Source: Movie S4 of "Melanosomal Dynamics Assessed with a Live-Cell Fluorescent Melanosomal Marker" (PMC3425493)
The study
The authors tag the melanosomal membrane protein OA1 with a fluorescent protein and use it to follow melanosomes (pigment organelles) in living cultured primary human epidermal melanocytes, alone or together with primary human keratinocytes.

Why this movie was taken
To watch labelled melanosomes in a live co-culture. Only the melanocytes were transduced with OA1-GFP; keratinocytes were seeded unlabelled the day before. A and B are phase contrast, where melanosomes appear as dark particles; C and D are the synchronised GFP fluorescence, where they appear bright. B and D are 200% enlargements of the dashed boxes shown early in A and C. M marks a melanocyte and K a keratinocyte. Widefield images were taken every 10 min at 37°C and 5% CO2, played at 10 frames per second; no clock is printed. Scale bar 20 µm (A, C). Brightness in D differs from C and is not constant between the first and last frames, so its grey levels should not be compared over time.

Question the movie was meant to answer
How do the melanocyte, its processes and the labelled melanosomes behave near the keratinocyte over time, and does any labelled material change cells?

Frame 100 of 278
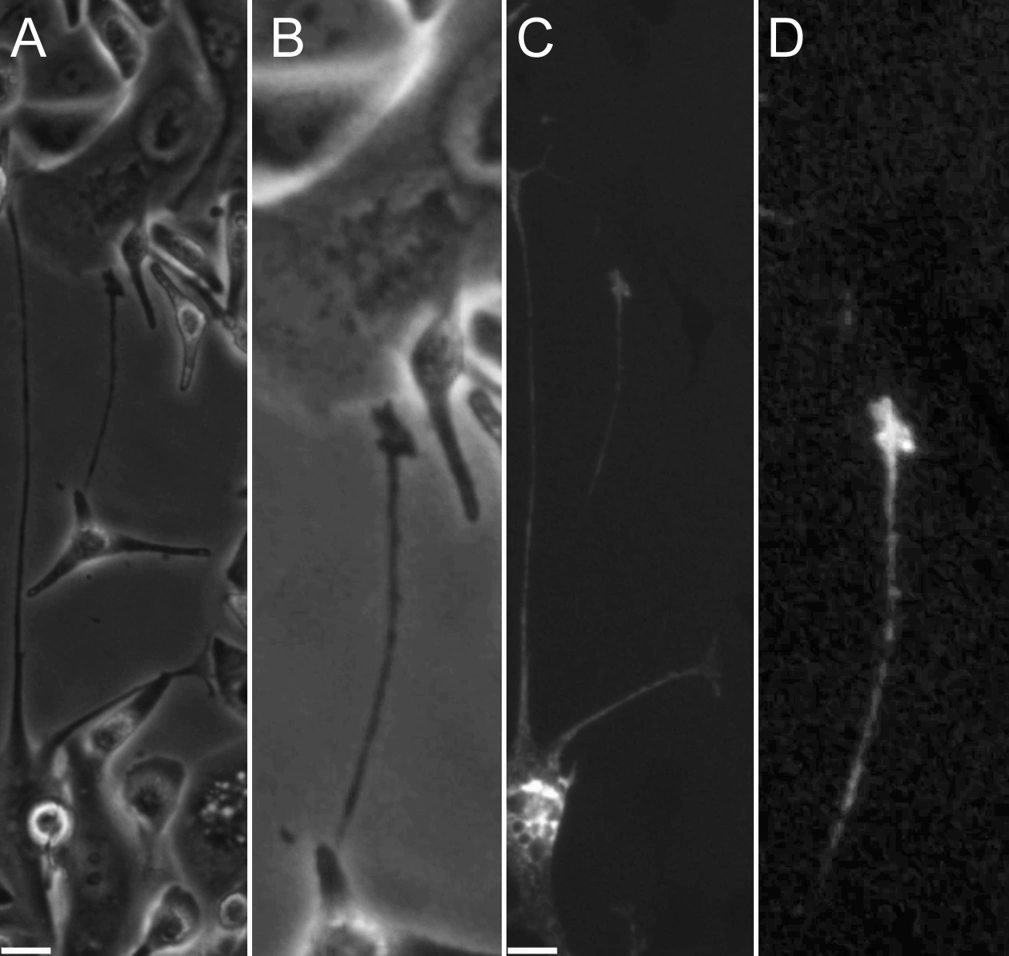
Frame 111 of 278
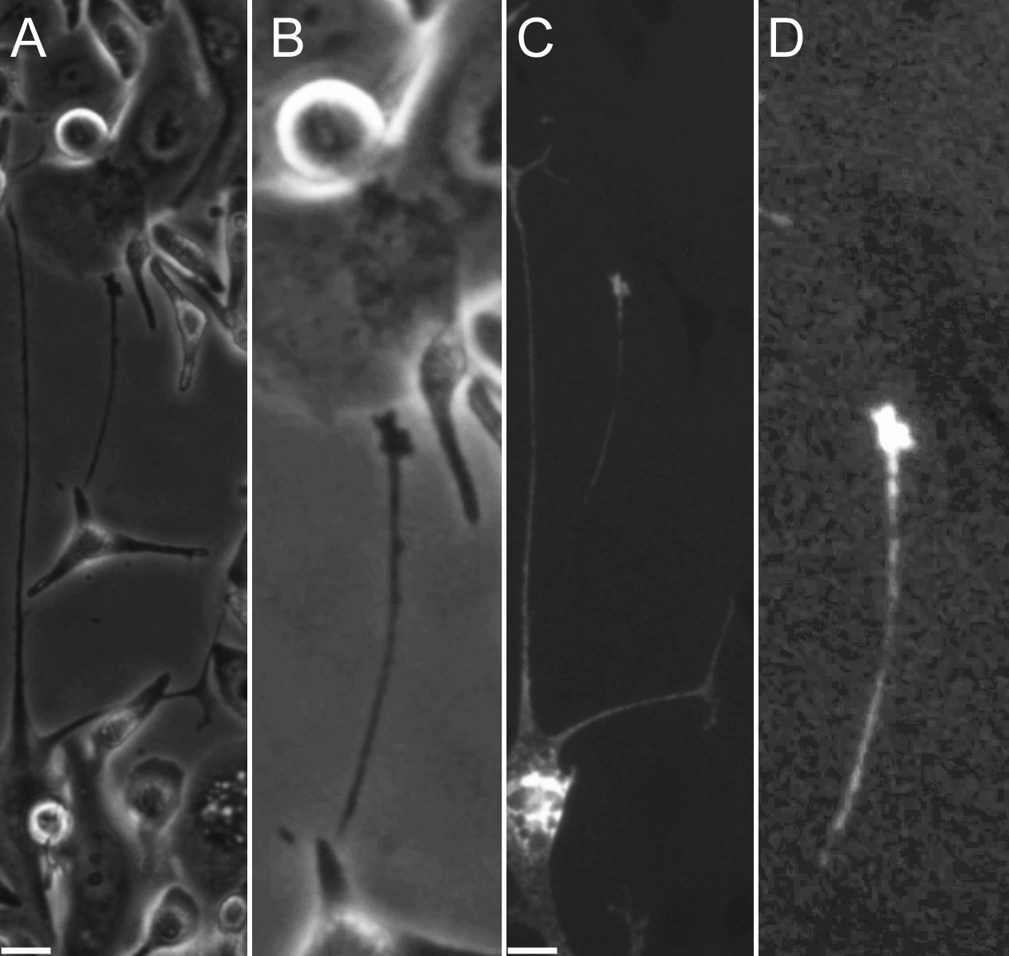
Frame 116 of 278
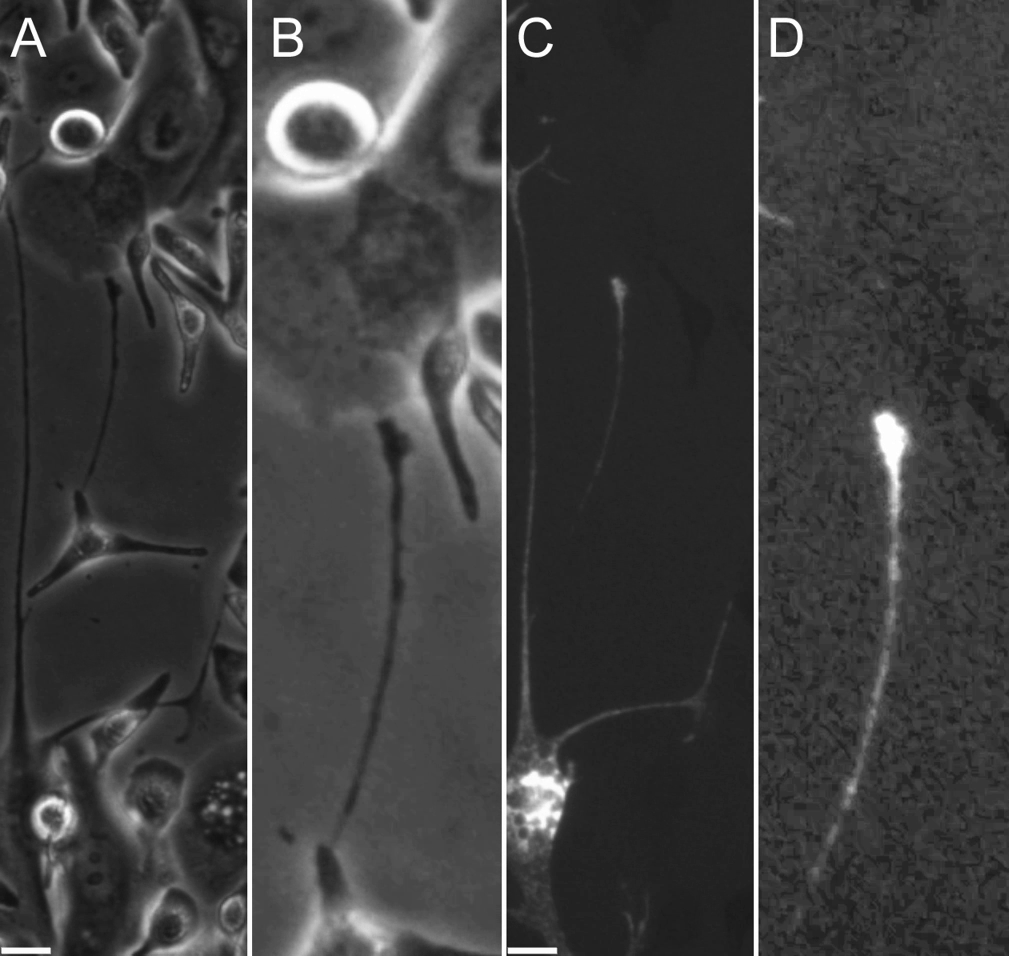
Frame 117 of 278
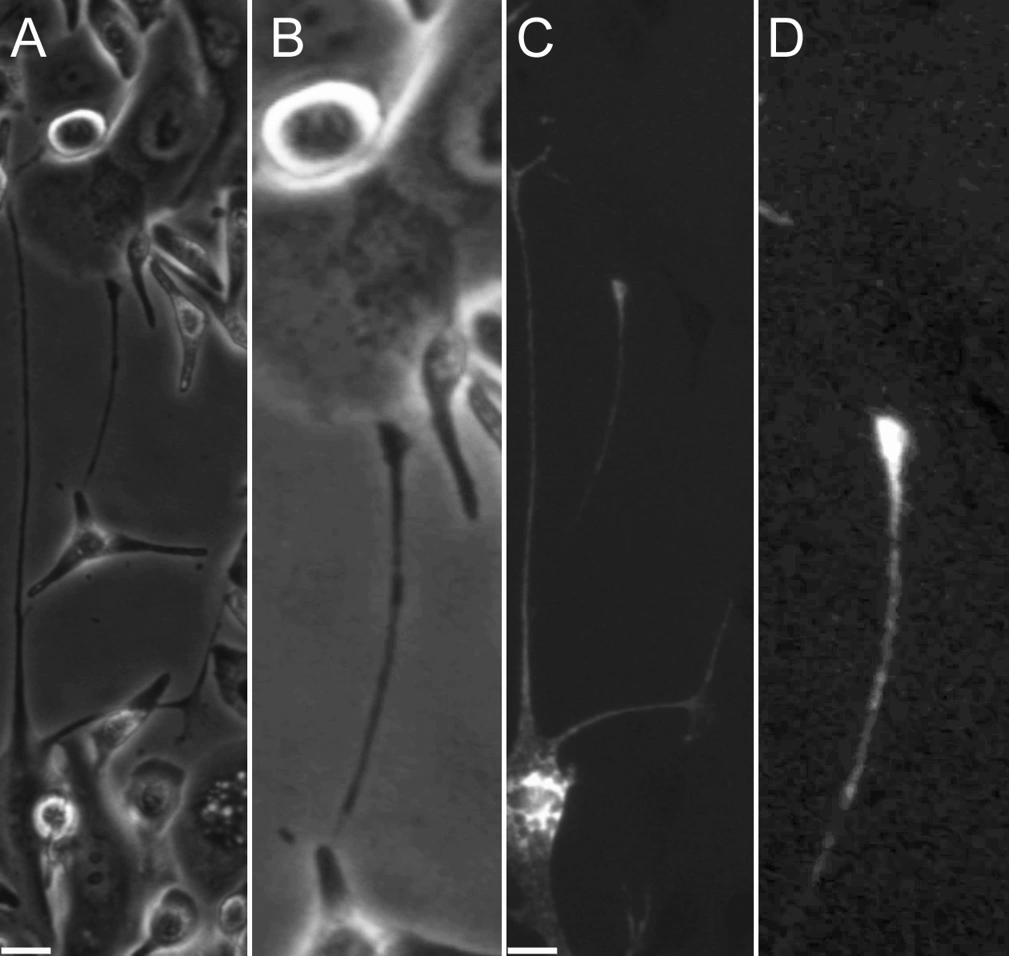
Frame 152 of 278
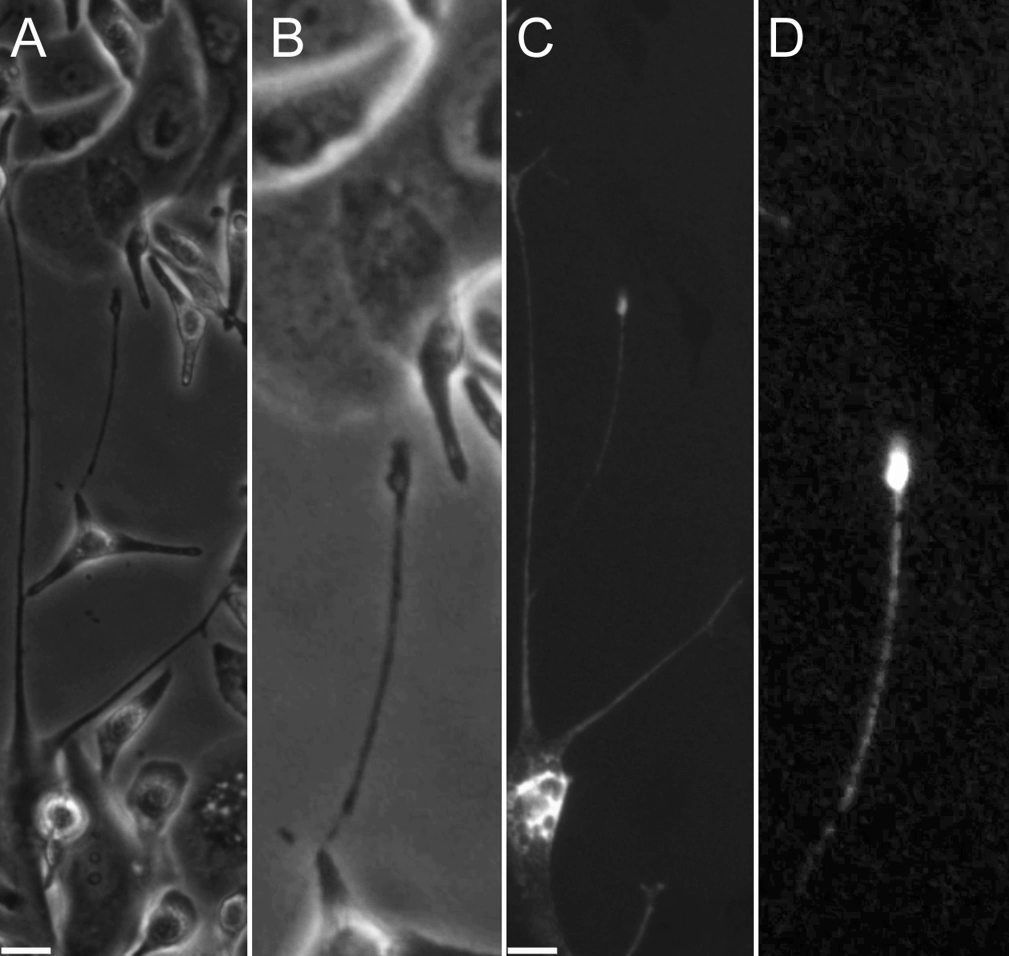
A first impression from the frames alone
A severed dendrite piece stays intact for about 17 h and then moves like a small polarised cell. Seen: after the last visible threads go, about 90 µm of labelled dendrite remains without a visible link to the body. Its free end shortens and reaches out again, and its tip rounds from club to wedge to knob. From about frame 170 it travels toward its former body-side end, with the swelling trailing a thin tail. Established: cytoplasm without a nucleus can stay motile in other cells. Inference: the fragment keeps working actomyosin, membrane integrity and some energy supply. Notably, what was the dendrite's front becomes its trailing mass. A sub-resolution tether is the main alternative.

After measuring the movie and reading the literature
"Severed" dendrite is mostly still tethered, and retracts
In the one event filmed, a pigment-cell arm that looks cut off is joined to its parent cell by a faint thread in 13 of 17 time windows measured, and its movement looks like an ordinary arm being pulled in, although a break of a few hours cannot be excluded.

Limits first. This is one event in one cell. Continuity of cytoplasm cannot be tested here, and in 4 of 17 time windows (frames 102-126, about 4 h) no complete link was detected.

The reader saw a dendrite piece cut from its melanocyte, lasting about 17 h and then moving like a small polarised cell. Its persistence, shape changes and movement are real. The severance is not shown.

At ordinary brightness the proximal dendrite fades out after about frame 85. Averaging brings back a thin OA1-GFP thread. Against nulls scanned in the same way, its weakest segment exceeds background in 13 of 17 windows between frames 74 and 182, two of them marginally. Up to frame 101 the thread reaches the sister dendrite just above the body; from about 132 it meets that sister higher up and stays visible as the knob makes its fast move. Movie S5, the same cell, agrees. A second dim spell occurs at 183-186, and a strong link is present again by 190-193. The meeting point climbed about 37 µm overall. Zippering of the two dendrites would explain this but is inferred, and part of the climb happened unseen. A spur on the sister during the gap could instead be a new branch that re-linked a broken piece; I give that 17%.

The motion fits retraction. The knob is almost still until frame 171, moves about 34 µm in 50 min, then slows, with a faint trail along its old path. From about frame 190 the sister dendrite is pulled about 10 µm toward the knob into a V, and relaxes once the knob joins it. This shows a mechanical link at that stage. It does not show one in the fast phase, when the sister stays straight. A second process, plainly connected, shortens from about 99 to 63 µm and forms a bright tip knob as it does so (1 of 1). So a knobbed, rapidly shortening process does not need to be detached.

The source paper already reports this event as retraction of the process toward the cell body; Fig. 6A-C shows club, knob and shortened process. It does not describe the faint tether or the merger with the sister dendrite. Neuronal retraction bulbs and fibres (PMC3705140) and axon zippering (PMC5478281) are the nearest opened parallels.

My estimate for this event: tethered retraction about 80%, temporary break and re-linking about 17%, self-propelled severed piece about 3%. What moves the fork and what pulls the knob are untested.

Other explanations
1. Broken at about frame 102 and re-linked to the sister dendrite at about 127-132, then retracted. About 0.17. For: no complete link in 4 of 17 windows, with only partial signal in S5; spur on the sister; tail fluorescence extending back toward it; junction displaced across the gap. Against: signal was already fading to the detection limit before the gap; no recoil in the gap; thread seen just beyond the thick end in phase throughout.
2. Severed throughout and moving as a self-propelled piece (the reader's reading). About 0.03. Against: link present in 172-177 and 178-182 pooled; knob moves along the thread and pulls the sister dendrite into a V. For: undetected link in 183-186 and no sister bending during the fast phase.
3. Purely passive elastic recoil for all motion: unlikely, since the slow phase lasts 26 frames and a second acceleration follows; overlaps with the best explanation for the first 50 min and is not tested by any drug.
4. Display artefact: explains the apparent cut end, not the motion. Drift, splicing and repeats do not explain it.

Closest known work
PMC3425493 (opened): same event, reported as process retraction. Left over: faint tether, fork moving along the sister dendrite, merger into it.
PMC3705140 (opened passages; growth cone collapse, NG108-15): club-like retraction bulb, or retraction fibres trailing behind; same shapes, different cell type; it cites 2-15 min retractions, against hours here.
PMC5478281 (opened passages; axon zippering): a fork between neighbouring shafts moves by adhesion against tension, of order 1 µm/min; here about 37 µm in 17 h and zippering is only inferred.
PMC5206284 (opened passages): fully detached keratocyte fragments that move on their own; the precedent for the reader's idea, not matched here.
PMC7461560 (opened passages): melanocyte dendrites release melanosome clusters; here the knob joins the cell's own dendrite.
PMC9856751 (abstract only): fly dendrites mechanically torn off; lead only.

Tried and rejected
First S5 registration failed; redone at scale 0.28, correlation 0.96. The first link test chose its best junction but used an unscanned null, so it was repeated with matched scanned nulls: the conclusion held, with 74-79 and 127-131 marginal. Fragment/sister fluorescence ratio dropped because of threshold and window effects. Automatic fluorescent end position dropped: it follows brightness. Single-maximum sister position replaced by peak finding plus images. Phase A is unusable in the outer gap because of the three-armed cell's halo. Searches 13, 14, 18, 19, 20, 27, 33 gave no matching report.

